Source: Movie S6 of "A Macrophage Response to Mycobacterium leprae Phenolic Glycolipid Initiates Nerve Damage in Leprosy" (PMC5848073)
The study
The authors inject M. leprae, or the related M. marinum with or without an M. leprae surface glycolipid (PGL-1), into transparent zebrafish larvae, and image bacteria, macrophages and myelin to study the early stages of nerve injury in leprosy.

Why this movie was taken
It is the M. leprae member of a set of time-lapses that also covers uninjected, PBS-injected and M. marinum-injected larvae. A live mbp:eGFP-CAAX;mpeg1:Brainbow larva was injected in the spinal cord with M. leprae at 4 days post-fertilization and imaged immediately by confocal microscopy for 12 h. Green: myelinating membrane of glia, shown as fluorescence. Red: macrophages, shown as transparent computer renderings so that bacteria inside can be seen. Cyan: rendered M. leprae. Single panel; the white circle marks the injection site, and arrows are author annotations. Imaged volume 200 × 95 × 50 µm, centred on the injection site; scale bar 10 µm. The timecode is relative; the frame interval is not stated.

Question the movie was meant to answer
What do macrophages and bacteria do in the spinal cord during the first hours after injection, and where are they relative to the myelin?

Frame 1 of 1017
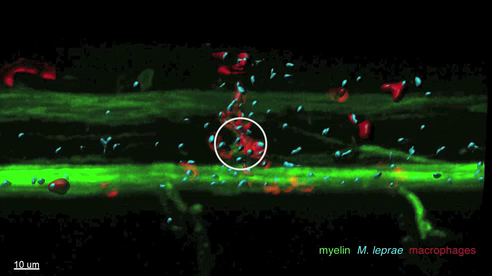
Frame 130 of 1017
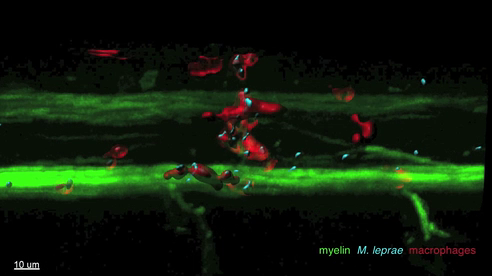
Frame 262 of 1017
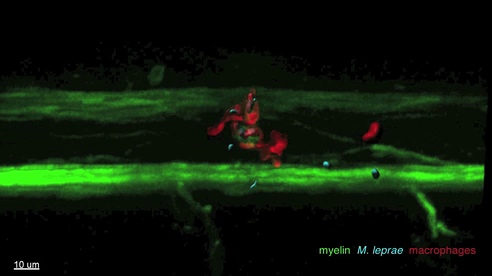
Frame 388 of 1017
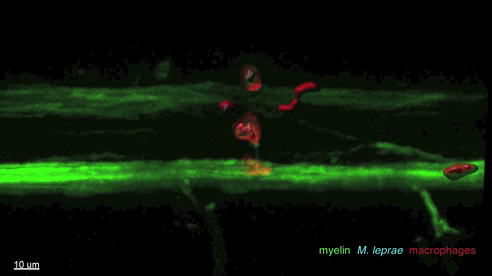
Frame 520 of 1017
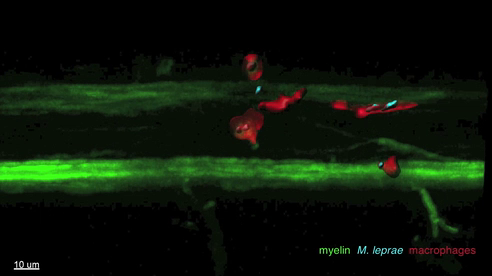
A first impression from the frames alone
Myelinated fibres may be pushed apart by a passing macrophage and then spring back. Seen in the close-up: while a macrophage overlaps the rostral ventral tract, the bright fascicles look forked, with a darker notch beside the cell at frame 319. By frame 348 the cell has gone and the tract looks nearly parallel again. A similar slight bowing may occur beneath the loaded macrophage at frame 910. Inference: the cell squeezes between fibres and displaces them reversibly. That would be mechanical evidence of contact, which projected overlap alone cannot give, and a way carriers could stress myelin without causing lasting loss.

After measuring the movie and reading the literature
Myelinated fibres part and close around a macrophage
In one event in one infected zebrafish larva, bundles of myelinated fibres bent apart by about one micrometre for roughly 50 minutes while a macrophage was seen among them, and closed again by the time it was next seen outside.

This rests on one event in one larva, and the decisive test, optical slices showing the cell between the fibres, cannot be run on a projected movie.

The ventral tract of the larval cord is a bundle of myelinated axons. Early in the movie its rostral part runs nearly straight. At frame 279 a macrophage appears within the tract outline and the bundle forks: fibres right of a notch rise dorsally and those to the left bulge ventrally. The fork lasts to about frame 344, in 11 of 11 time points, and closes by the next one, when a macrophage is seen just outside. With about 4.5 minutes per time point (inferred), that is about 50 minutes, longer than first described.

The displacement is well above noise. Fascicles at x 96-120 moved by a mean of 1.94 pixels, about 0.8 micrometres, against a spread of 0.27 pixels at other times; the next segment moved the opposite way. Smooth drift cannot do this. A drawn surface cannot either, since the fork persists in the 3 of 11 time points with no rendered cell.

The likeliest cause is a macrophage lying between fascicles and holding them apart. It was seen left of, across and right of a notch that stayed in place, so it was not simply passing. Windows beside macrophages elsewhere in the movie moved slightly more than chance, a tiny effect that rendered edges could feed.

Several results count against a general rule. By eye, about five other visits by embedded-looking cells to the same stretch gave no clear fork. Brief kinks at frames 369, 585 and 609 had no rendered cell touching the fibres. Macrophages missed by the rendering could explain these, but that is untested. None of three other injected movies showed a sustained block beside a macrophage, and the PBS movie had short displacements with no cell; their tracts are diffuse or crowded and the detector was not validated there, so this is weak.

The paper says macrophages flatten as they move between axons beside intact sheaths. The figures opened, 5 and S4, and the passages read do not report fibres parting and recovering. Searches gave related work on microglia displacing synapses and leukocytes exerting force, seen only as abstracts. Recovery of shape shows no gross lasting loss; stress, harm, and any role of infection or PGL-1 are untested.

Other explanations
1. Intrinsic or unrelated fibre movement, with the macrophage coincidental or using a gap opened by something else: about 20%. For: kinks at 369, 585 and 609 without an overlapping rendered cell, and at least 5 embedded-looking visits without a fork. Against: those kinks last about one time point each, while this one lasts 11 and starts and ends with the cell. Unrendered macrophages could explain the brief kinks, since bacteria move with no red surface around them, but this is untested.
2. Whole-larva twitch, drift or stage shift: about 5%. Drift is smooth, about 0.1-0.3 px per time point, and cannot give opposite local shifts lasting 11 time points.
3. Rendering, shading or masking artefact: about 5%. The fork is plain at 303, 321 and 327, when no surface is drawn. Green saturation (about 21% of the sampled region) hides fibre detail but not the edges.
4. The cell pulls fibres by adhesion rather than wedging them: about 5%. Projection cannot separate the two.

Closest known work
PMC5848073 (source; opened in passages and figures) is the nearest paper opened: same larva, macrophages moving between axons beside intact sheaths. What is left as new is the measured parting and recovery of fibres in one event.
Not opened, abstracts only: PMC10912170, microglia displace surrounding GABAergic synapses, the same kind of physical displacement but of synapses in cortex. PMC12140350, leukocytes exert forces against confining surroundings; studied in vitro with a deformable interface. PMC8735623, Drosophila macrophages infiltrate against tissue resistance; no myelin.
No paper other than the source was opened, so novelty rests on titles and abstracts.

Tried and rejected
Drift and twitch rejected by local, opposite displacement. Rendering shadow rejected because the fork persists with no drawn surface. The idea that the fork follows the cell was rejected: the kink stays put. Size of displacement does not simply track cell position: it is smallest at f285 (-0.57), with the cell far left, but -2.72 at f303, when the visible bacterium is also left. Frame 910 rejected as a second case because it is covered. Large shifts at x 320-400 were set aside as unstable tracking around dense renderings. Smaller dorsal shifts near x 184-230 (f321-339) and x 160-180 (f540-575) beside embedded-looking cells are only candidates. A first run on the other movies returned nothing; the rerun found blocks only in PBS, at f628-640 and at the very end, with no macrophage overlap on the map: movement without a cell, which also counts against specificity.

